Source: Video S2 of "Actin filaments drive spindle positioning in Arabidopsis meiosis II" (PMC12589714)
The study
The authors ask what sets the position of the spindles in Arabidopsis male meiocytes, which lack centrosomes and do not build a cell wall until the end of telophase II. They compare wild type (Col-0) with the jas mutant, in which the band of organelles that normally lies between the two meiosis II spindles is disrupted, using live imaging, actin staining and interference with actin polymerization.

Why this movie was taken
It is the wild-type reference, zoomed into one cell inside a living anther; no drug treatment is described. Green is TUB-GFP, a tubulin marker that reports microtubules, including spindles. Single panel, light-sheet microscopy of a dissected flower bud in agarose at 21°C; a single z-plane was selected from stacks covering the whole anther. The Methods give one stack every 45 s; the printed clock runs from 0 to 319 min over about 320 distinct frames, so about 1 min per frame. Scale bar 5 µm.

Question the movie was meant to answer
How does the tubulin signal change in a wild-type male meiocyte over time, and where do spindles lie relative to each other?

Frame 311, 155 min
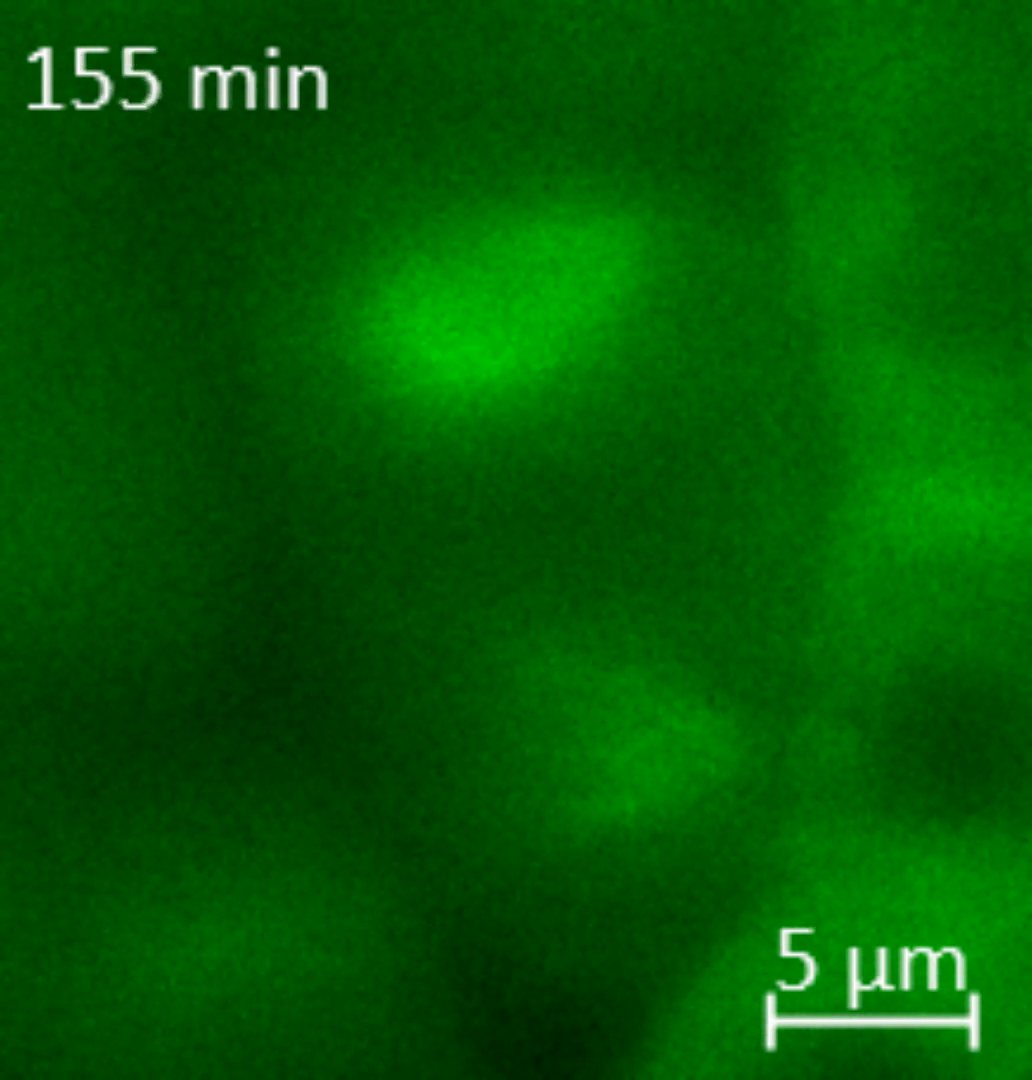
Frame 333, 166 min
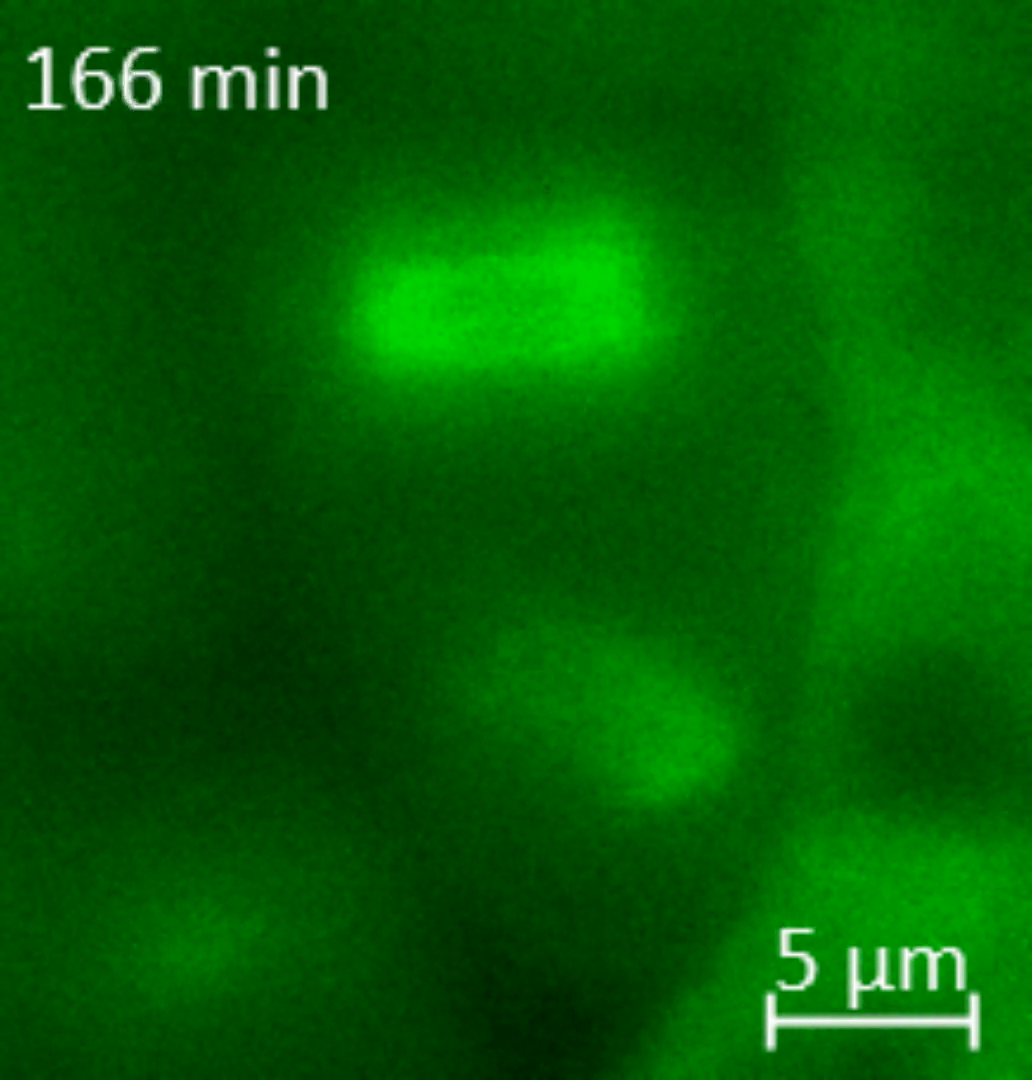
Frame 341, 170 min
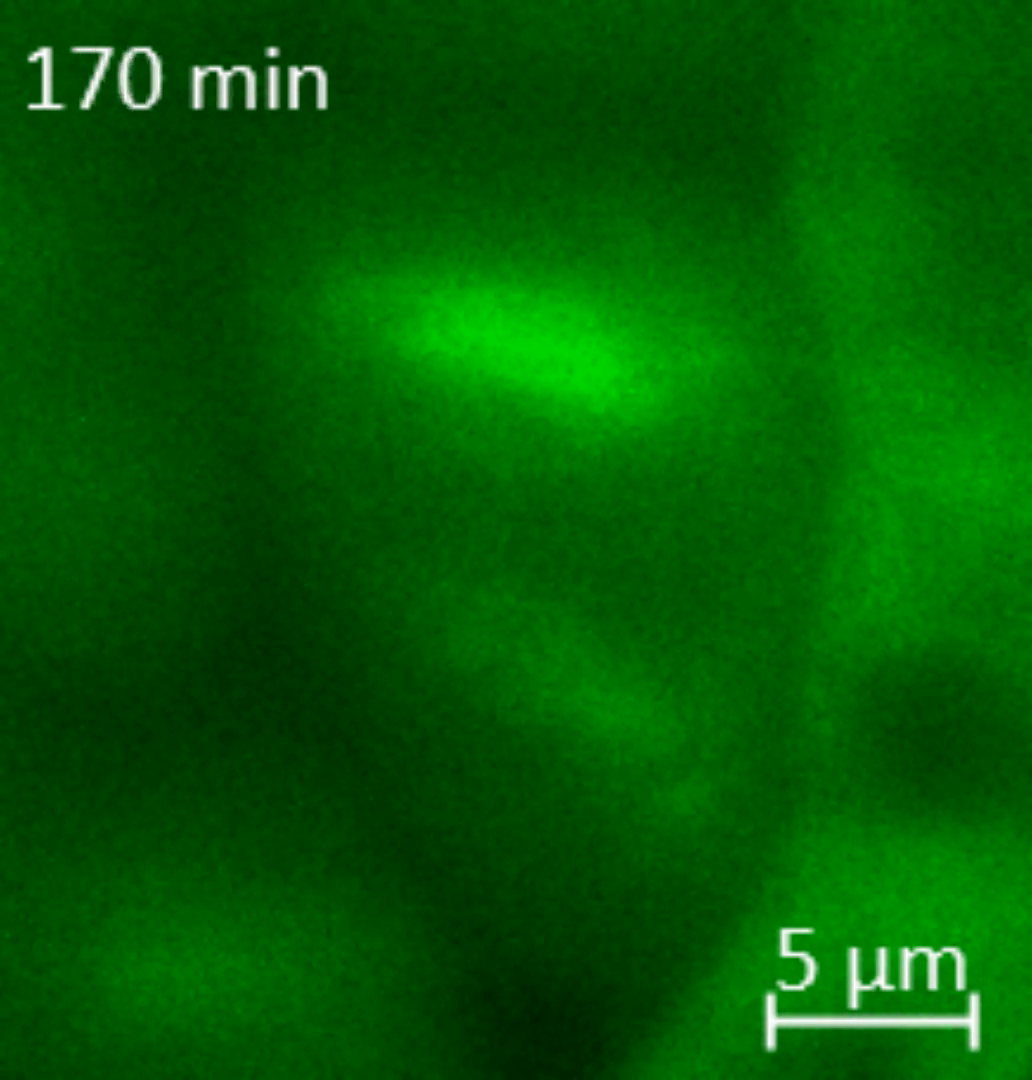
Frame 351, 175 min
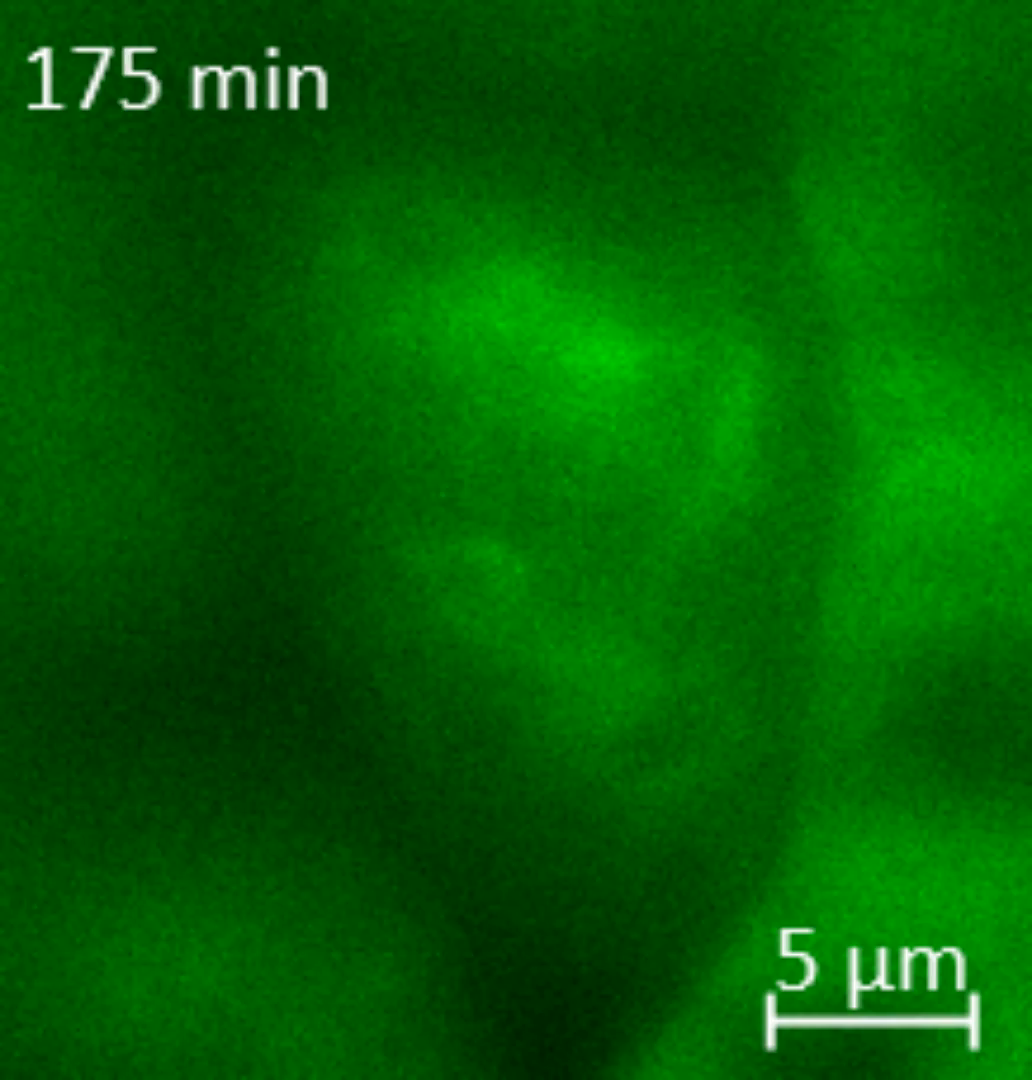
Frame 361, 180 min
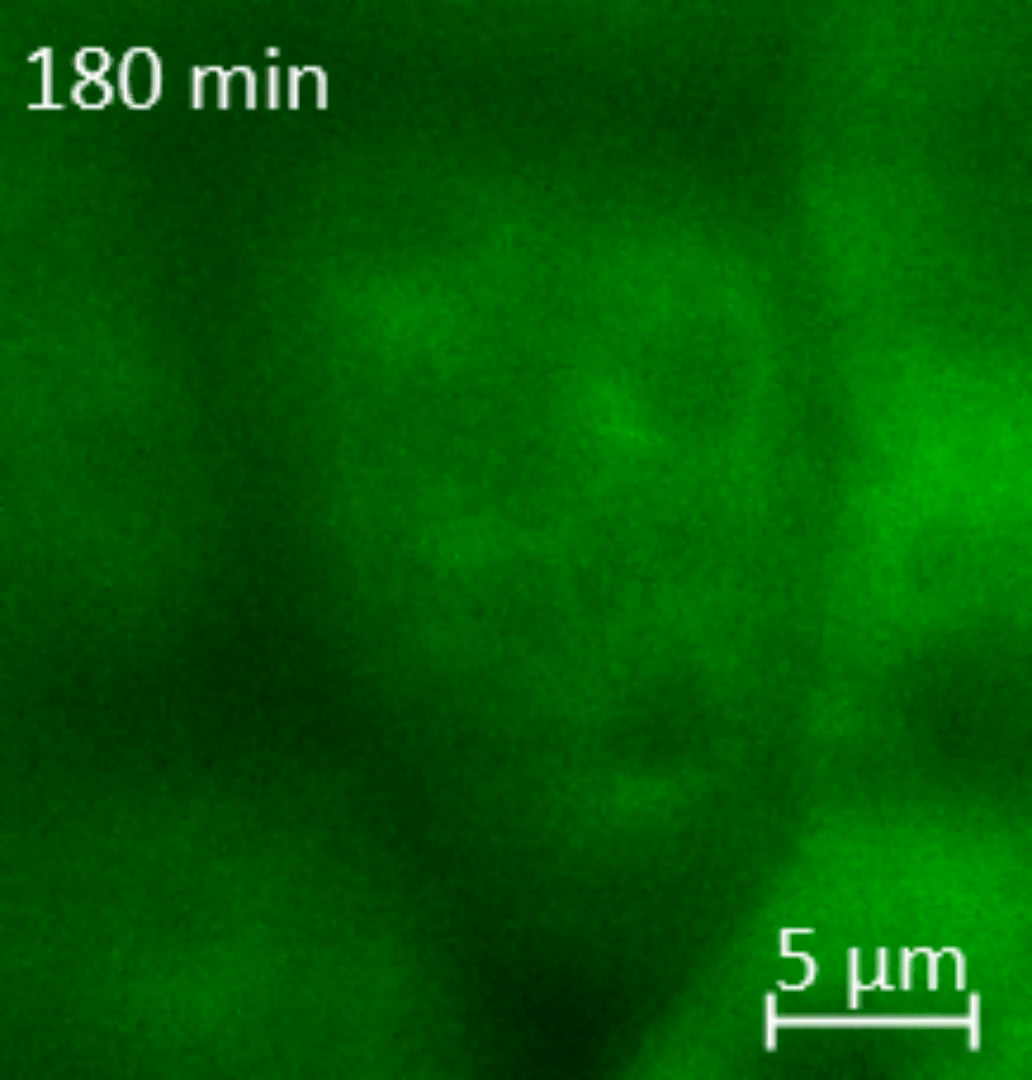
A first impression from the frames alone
Spindle separation and orientation loosen at anaphase II as the tubulin-poor zone fills. Seen: from 166 to 173 min the brighter spindle turns by nearly 30° toward its sister's in-plane direction, their centres approach from about 10 to 7 µm, and by 175-180 min the dark zone between them fills with TUB-GFP. Two of the resulting nuclei then lie about 10 µm apart by 191-200 min, so final nuclear spacing does not simply follow midzone spacing. Known: an organelle band normally lies between these spindles. Inference: the barrier may be mechanically permissive after metaphase II, or elongating spindles may push against the confined cell edge and pivot. Tubulin release alone could explain the filling, and rotation through the plane could mimic the approach.

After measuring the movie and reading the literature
Sister spindles move together as anaphase II starts
In normal Arabidopsis pollen mother cells of one anther, the paired second-division spindles hold nearly steady and then, in 7 of 7 measurable cells, move about 2 micrometres closer within minutes around the start of anaphase II; the source paper already plots this late approach and ascribes it to changes in tubulin.

What cannot be tested comes first. One tubulin plane shows neither the organelle band nor three-dimensional poles, so whether a barrier loosens, or confinement steers the spindles, stays open.

An Arabidopsis pollen mother cell holds two second-division spindles in one cytoplasm. The first reader saw them turn and draw together late in that division. Both are in the pixels. Centres sit about 10-11 µm apart until 166 min, then reach 7.4 µm by 172 min, while the brighter spindle turns from -6.5 to +25 degrees. Landmarks beside the cell move at most 0.21 µm and no frame is spliced.

The approach is shared across this anther. In the companion movie of the same recording, 7 of 7 pairs (six other cells) lose 0.38 +/- 0.17 µm over about 11 min of metaphase II, then 2.22 +/- 0.30 µm in about 7 min; the change of slope falls at 162.5-167 min in every pair. The turn is not shared: of three cells with a clearly elongated array, only the main cell shows it, and tilt through the plane could produce it.

Anaphase is the likely setting. Arrays lengthen around the approach in 3 of 7 pairs, but in one pair (G) lengthening is seen only afterwards, and three pairs are uninformative. I infer, without a geometric test, that longer spindles in a rounded cell are pushed towards its middle. The paper's alternative, changing tubulin, fails for three pairs whose brightness holds within 10% while they move, but brightness does fall in the other four, so it may contribute. Two cells have measurable nuclei, 8.5 and 8.9 µm apart, wider than their last midzone spacing; the reader's 10 µm was slightly high. That hints at inward-bowed midzones, though nuclei may have moved later.

The dark zone then fills from 78 to 113 grey levels while the whole-cell mean stays flat, with smaller rises elsewhere. Tubulin redistribution between the nuclei explains it. In jas, several pairs touch before anaphase, by eye, so mutant convergence has another timing.

The source paper already states a late decrease and plots wild type falling from about 5 to 3.5 µm after a stable phase. It does not mention turning, elongation timing or nuclear spacing; Fig. S1 adds none. A review describes the band lasting through anaphase II and dispersing between the nuclei afterwards.

Verdict: a real approach, seen in 7 of 7 pairs of one anther and largely in the source paper. Bowed spindles beside an intact, bent band in full stacks would support confinement; band dispersal before approach would support loosening.

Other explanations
1. Tubulin redistribution, the paper's 'dynamic changes in tubulin' (about 25%). For: peaks fall during approach in C, D, H and partly A; poles dim from 170 min. Against: E, F, G move with steady peaks and the main spindle is still whole at 169 min.
2. Organelle band loosens first and admits the spindles (about 15%). For: review says organelles are released after anaphase II. Against: the review keeps the band through anaphase II and approach begins around anaphase onset; midzone TUB-GFP rises with or after approach, not before. Tubulin does not report the band, so this is untested, as is a bent but intact band.
3. Rotation through the plane / projection (about 10% for the approach; a strong candidate for the 30-deg turn, which is seen in 1 of 3 suitable cells). For: single z-plane; dim sister goes from blob to rod. Against for spacing: same sign in 7 of 7 differently oriented pairs and stable landmarks.
4. Actin pulling as proposed for jas (about 5%). No actin signal here; in jas the approach comes before anaphase (by eye).
The filling alone needs no barrier failure: tubulin release plus internuclear arrays suffice.

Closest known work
Nearest: PMC12589714, the source (opened): same late WT approach, plotted. Left as new: only that it is abrupt and about 2 µm in 7 of 7 pairs of one anther, that peaks hold in 3 of 7, and the turn in 1 cell.
PMC9640475, review (passages opened): band kept through metaphase and anaphase II, organelles then released between the four nuclei, perhaps by radial microtubule arrays; slight band bending noted in an orchid. No spindle tracking in passages read.
PMC5853252 (passages opened): JAS in the band; no spindle dynamics.
PMC9467646 (passages opened): radial microtubule arrays, fixed cells.
PMC6559805 (passages opened): live tubulin in Arabidopsis male meiosis every 3-15 min; anaphase II not a landmark.
PMC7012603 (passages opened): light-sheet meiosis with chromatin marker.
Brownfield et al. 2015 did not appear in searches, so was not checked.

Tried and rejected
Stage drift and focus jump: rejected; a first script failed. Splices: none in the interval. Tracker settings: four agree. General 30-deg rotation: not upheld; H stayed at 33-37 deg and E at -62 to -47; compact arrays give meaningless angles. Universal coupling to elongation: not upheld, 3 of 7 support, G speaks against, 3 uninformative. My earlier by-eye nuclear spacing of 9-10 µm in F, G and E: reduced to 8.5 and 8.9 in F and G; automatic detection in A, D, E and H picked cell borders and gaps, so those are not counted. Spacing after 173 min from the half-maximum mask: discarded. jas as a clean negative control: rejected.

